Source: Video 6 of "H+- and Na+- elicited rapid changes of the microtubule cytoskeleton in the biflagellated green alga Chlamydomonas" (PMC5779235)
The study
The authors film microtubules in living Chlamydomonas reinhardtii, a unicellular alga with two flagella, and test how changes in ions, including acid and salts, affect them.

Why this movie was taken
It follows tub2 cells, a mutant with a missense change in β-tubulin that makes microtubules more stable. Cells were held for 5 min in 10 mM acetic acid (pH 3), which acidifies the cell interior, then flushed in a perfusion chamber with HEPES buffer (pH 7.4) containing 5 mM Na+. They express EB1-NeonGreen, a fluorescent form of a protein that preferentially binds growing microtubule plus ends; in untreated cells it appears as moving comets. Widefield fluorescence, displayed with inverted grey levels (dark = more signal). Two cells are shown, one above the other. One frame per second; the printed clock runs from 01:00 to 02:39 (min:s), apparently time after the wash. The scale bar is unlabelled in the movie; it is 5 µm in the matching figure.

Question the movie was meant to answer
What do EB1 signal and microtubules do in tub2 cells after the acid is replaced with Na+ buffer?

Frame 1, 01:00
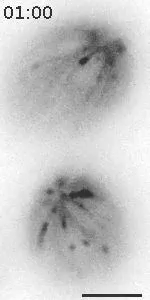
Each Chlamydomonas cell organises its microtubules from the basal bodies at its flagellar (apical) end: four stable rootlet bundles and more dynamic cytoplasmic microtubules fan out beneath the cell surface, plus ends generally leading away from the apex. EB1 recognises the freshly added, GTP-like tubulin lattice at a growing tip, so a comet normally marks assembly and fades when growth stops. The experiment asks how this array responds when acid stress is replaced by neutral Na+ buffer, in cells whose tub2 tubulin resists disassembly.

One minute on the clock, apparently after the wash, both cells hold organised EB1-NeonGreen. In the lower cell, streaks radiate from an apical focus, with spots farther out that could be tips or microtubules seen end-on. Two streaks are about 2 µm long, and the one beside the apex is very intense and thick. That probably means EB1 is spread along lattice, or that several microtubules are bundled. In the upper cell, fainter fibres diverge from the apex and one compact spot sits on a fibre, amid a diffuse pool that is partly out-of-focus light. Microtubule tracks therefore seem to be present, either surviving the acid or regrown since. Whether the EB1 marks growing ends cannot be told from one frame.

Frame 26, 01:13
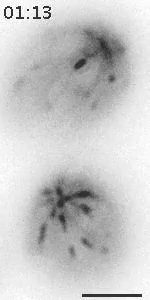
Several microtubules are already growing slowly, because EB1 spots in both cells extend outward while their rear edges stay put. In the lower cell, two outlying spots lengthen into short streaks, and the tip of one gains about 0.5 µm. A fibre beside the intense streak condenses its signal into a blob, whose outer edge then moves out about 0.5 µm. In the upper cell, the outer tip of the compact spot gains about 0.5 µm along its fibre. Other ends, including the streak below the lower cell's apex and the spots far from the upper cell's main patch, gain only 0.1-0.2 µm. These ends move in diverging directions, so whole-cell drift does not explain them.

The faster ends advance at roughly 0.035-0.06 µm/s, below the 0.1-0.3 µm/s of EB1 comets in many cells, so growth is probably held back rather than stopped. Meanwhile EB1 builds up at both apices, the intense streak slims to a thin stalk with a dense outer body, and the faint fibres between streaks fade. EB1 may be shifting from lattice toward ends and the basal-body region as internal pH recovers, although a small focus change could also sharpen spots and hide fibres. Fading EB1 alone does not show that microtubules disassembled.

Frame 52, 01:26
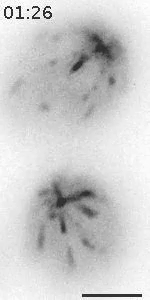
Slow plus-end growth continues in both cells, and its pace differs between microtubules. In the lower cell, the rearmost streak extends its tip by about 0.8 µm (0.06 µm/s) while its rear stays put. The blob beside the stalk stretches into a streak and gains 0.3-0.5 µm, and the streak just below the apex gains only about 0.2-0.3 µm. The apical focus does not follow them, so whole-cell drift is unlikely. In the upper cell, the compact patch stretches along its fibre, its tip advancing about 0.3 µm, and most other outlying spots creep out 0.2-0.3 µm. That is roughly 0.02-0.06 µm/s, below typical comet speeds.

EB1 meanwhile concentrates at the apex, where the lower cell's focus thickens and the upper cell's apical signal darkens. Several outlying streaks in the lower cell pale, while faint spots become clearer in the upper cell as its diffuse pool thins. Probably assembly is still slow because internal pH is recovering, with EB1 redistributing among sites, although bleaching and small focus changes could contribute. The longer, paler streaks could also reflect EB1 persisting on slowly maturing lattice.

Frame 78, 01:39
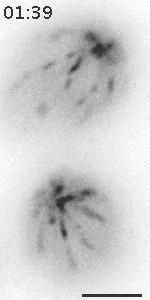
Microtubule assembly appears to be picking up near the apex of both cells, while older, distal EB1 patches lose signal. In the lower cell, EB1 at the apical focus extends about 1 µm along the base of the neighbouring stalk as the stalk's outer body pales, and a separate spot condenses from the other apical arm. This could be a new plus end leaving the basal-body region along an older microtubule, although EB1 loading onto existing lattice would look similar.

In the upper cell, EB1 advances beyond the main patch and resolves into a fainter, separate spot about 1 µm farther out, averaging roughly 0.1 µm/s. That approaches comet speed, so one microtubule may have outgrown its bundled neighbours. Several EB1 spots now lie in file along a long lateral fibre. The one nearer the apex moves out almost 1 µm and the next about 0.6-0.7 µm, so a series of ends may be growing along one track. Other spots gain about 0.4-0.6 µm.

Recovery is uneven. One lower-cell streak thins and pales as its tip advances about 1 µm, whereas the rearmost streak stops advancing and fades. EB1 is probably leaving aging lattice as tips grow or stall, though bleaching may contribute.

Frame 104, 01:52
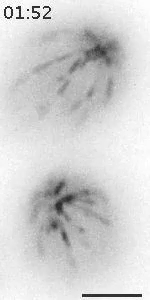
Slow plus-end growth is now spread across much of the array in both cells, with EB1 moving outward on many microtubules at similar rates. In the upper cell, a spot on the long lateral fibre advances about 0.8 µm and lengthens, nearly joining the signal behind it into one faint line. Other outlying spots stretch by 0.5-0.7 µm into short streaks pointing away from the apex. In the lower cell, the tip of the streak below the apex advances about 0.5-0.7 µm, faster than before. These rates, roughly 0.04-0.06 µm/s, match the faster ends seen earlier, so the change is that more microtubules take part. They stay below typical comet speeds.

EB1 also leaves the upper cell's compact apical focus and main patch, which pale as the signal spreads into strands, including one on the far side of the apex. A short strand extends from the lower cell's focus, and its stalk's outer body fades, revealing two fibres. New ends probably are leaving the basal-body region, although EB1 loading onto existing lattice or a slight focus change could contribute. The long streaks suggest EB1 still lingers behind the tips.

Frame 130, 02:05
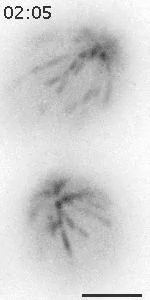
Plus-end growth continues in both cells, but at an uneven pace from one microtubule to the next. In the lower cell, the streak below the apex advances about 0.7 µm, and a neighbouring outlying spot gains about 0.4-0.6 µm as it stretches into a short streak. The short strand that left the apical focus moves out about 0.5 µm behind that spot, probably as a separate, younger end following a similar path. In the upper cell, one weak spot beside the main fibre becomes a distinct streak and advances about 1 µm (roughly 0.07-0.08 µm/s), whereas its neighbour and the lateral fibre's tip barely move. A streak along the cell's opposite side meanwhile gains about 0.5-0.6 µm. The stalled tips show that not every microtubule keeps growing.

EB1 also becomes less concentrated near the apex. The lower cell's focus shrinks as signal appears along the stalk and farther along the apical arm, and its nearby blob pales and spreads. EB1 is probably leaving bundled or persistent sites for new ends, although the overall dimming suggests bleaching too.

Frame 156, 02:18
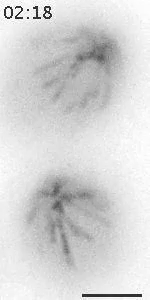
Plus ends keep growing in both cells at the same slow, uneven pace, and EB1 still trails far behind them. In the lower cell, the streak below the apex advances about 0.7-0.9 µm (roughly 0.06-0.07 µm/s) while its rear barely moves, so it lengthens to about 2.5-3 µm rather than travelling as a compact comet. The former blob near the apex resolves into a short fibre extending about 0.6-0.8 µm away from the apex. The strand behind the outlying spot joins it within a few seconds, yet the leading tip gains only about 0.4 µm. A younger end catching an older one, or EB1 filling the lattice between them, would look alike.

In the upper cell, one streak advances about 0.7 µm and its neighbour about 0.4 µm, whereas the lateral fibre's tip stays stalled and pales. Slow loss of EB1 from new lattice could explain the long streaks. The tub2 tubulin need not be the cause, because a wild-type cell given the same wash also forms EB1 streaks about 3 µm long. Bleaching probably adds to the general fading.

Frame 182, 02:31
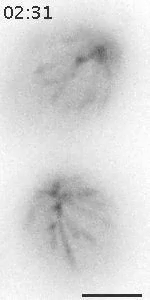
Plus-end growth slows at several ends over this interval, most clearly in the upper cell, so the recovery is not a steady acceleration toward normal comet traffic. In the upper cell, the previously growing streaks fade with little net advance, and the lateral tip stays stalled. In the lower cell, the long streak below the apex slows to a gain of about 0.3-0.5 µm, and its neighbour gains roughly 0.2-0.4 µm and pales. The short fibre next to them is an exception, as its far end still gains about 0.5 µm (0.04 µm/s). The slower ends may be pausing as they near the cell's far side, although curving out of focus would also hide growth. Fading EB1 would fit a pause, with no need for disassembly.

EB1 is again more compact near the apex: the upper cell's main patch sharpens, as does the spot at the base of the lower cell's stalk. A new spot condenses near the apical end of the short fibre and stays almost in place. It could be a slow new plus end or EB1 collecting on existing lattice. Bleaching probably adds to the general paling.

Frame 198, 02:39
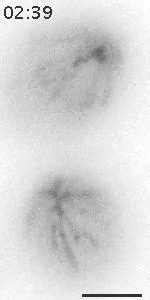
Plus ends are still creeping outward in the lower cell, so growth there is not arrested. The long streak below the apex gains about 0.3-0.4 µm in 8 s (roughly 0.04-0.05 µm/s), and its paler neighbour extends by a similar amount. Behind that neighbour's tip, EB1 condenses into a separate spot that shifts outward about 0.3 µm, probably a trailing plus end. A denser spot also forms near the rear of the long streak but barely moves, so retained or newly loaded lattice EB1 is as likely there.

The spot on the short fibre stays in place and that fibre's far end now gains almost nothing, which fits EB1 held on lattice better than a growing end. In the upper cell, the main patch pales and elongates slightly while distal streaks fade without clear advance.

By the end, both cells retain an apical EB1 focus, and fibres remain visible, with no clear wave of disassembly. Growth has continued unevenly, without brisk comet traffic; bleaching limits how far the fading can be interpreted.

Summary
Chlamydomonas grows its microtubules from the basal-body region at the flagellar end, and EB1 preferentially marks lattice that has just been added at plus ends. At 01:00, both tub2 cells already hold an organised array, with EB1 at the apex and in streaks and spots far from it. By 01:13, several of these spots are lengthening outward by about 0.5 µm, while other ends hardly move. From 01:26 to 01:52 more ends take part, mostly at 0.02-0.08 µm/s, and EB1 first gathers at the apex and then spreads into strands. Through 02:18, growth continues but varies between microtubules: the lower cell's main streak keeps advancing and lengthens, while a lateral tip in the upper cell stalls. Several ends slow around 02:31, and some creep on in the lower cell to 02:39. Low pH has been reported to freeze microtubule growth in this alga (PMC10561824), so rising internal pH probably permits assembly here, while lingering EB1 keeps the ends looking like streaks. Apical foci persist, and general paling probably includes bleaching.

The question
Partly answered. After the switch to Na+ buffer, EB1 marks slow, uneven outward growth from the first frame shown, and this spreads to more microtubules between 01:26 and 01:52. Apical EB1 and fibres remain at 02:39, and no wave of disassembly is visible. The matching wild-type movie gives a useful contrast. At 01:00 the one wild-type cell shown holds EB1 almost only at the apex, with one distal spot. It then sends out streaks from the apex at about 0.05-0.12 µm/s. The tub2 cells start with several distal EB1 spots that grow where they are, which fits microtubules that survived the acid and serve as ready ends. This is not proof, because EB1 reports microtubules only indirectly, few cells are shown, and the pre-acid state, acid treatment and first minute are missing. A Na+-free wash and a tubulin marker would be needed to assign causes to Na+ or tub2.

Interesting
1. EB1 streaks lengthen although growth is slow. The lower cell's main streak goes from about 1.6-1.9 µm (01:26) to 2.4-3 µm (02:18) and over 3 µm by 02:39, as its tip advances at roughly 0.05 µm/s. EB1 therefore may stay on lattice for close to a minute. The wild-type cell forms similar streaks after the wash, so this probably belongs to recovery from acid rather than to tub2. Slow lattice maturation, direct lattice binding or overlapping ends could explain it. Moderate confidence. Test: two-colour tubulin and EB1 kymographs, in wild type and tub2, with and without acid.

2. Some ends seem to follow earlier ones (01:39-01:52 on the upper cell's lateral fibre; 02:05-02:18, and again at 02:39, in the lower cell), perhaps growing along existing microtubules in bundles. Low to moderate confidence. Test: TIRF or super-resolution imaging of tubulin, or electron tomography.

3. EB1 gathers at the apex (01:13-01:26) before strands spread from it (01:39-01:52), perhaps reflecting renewed nucleation at the basal bodies. Low confidence, since focus shifts could contribute. Test: image γ-tubulin with EB1 and an internal pH sensor, and count departing ends.

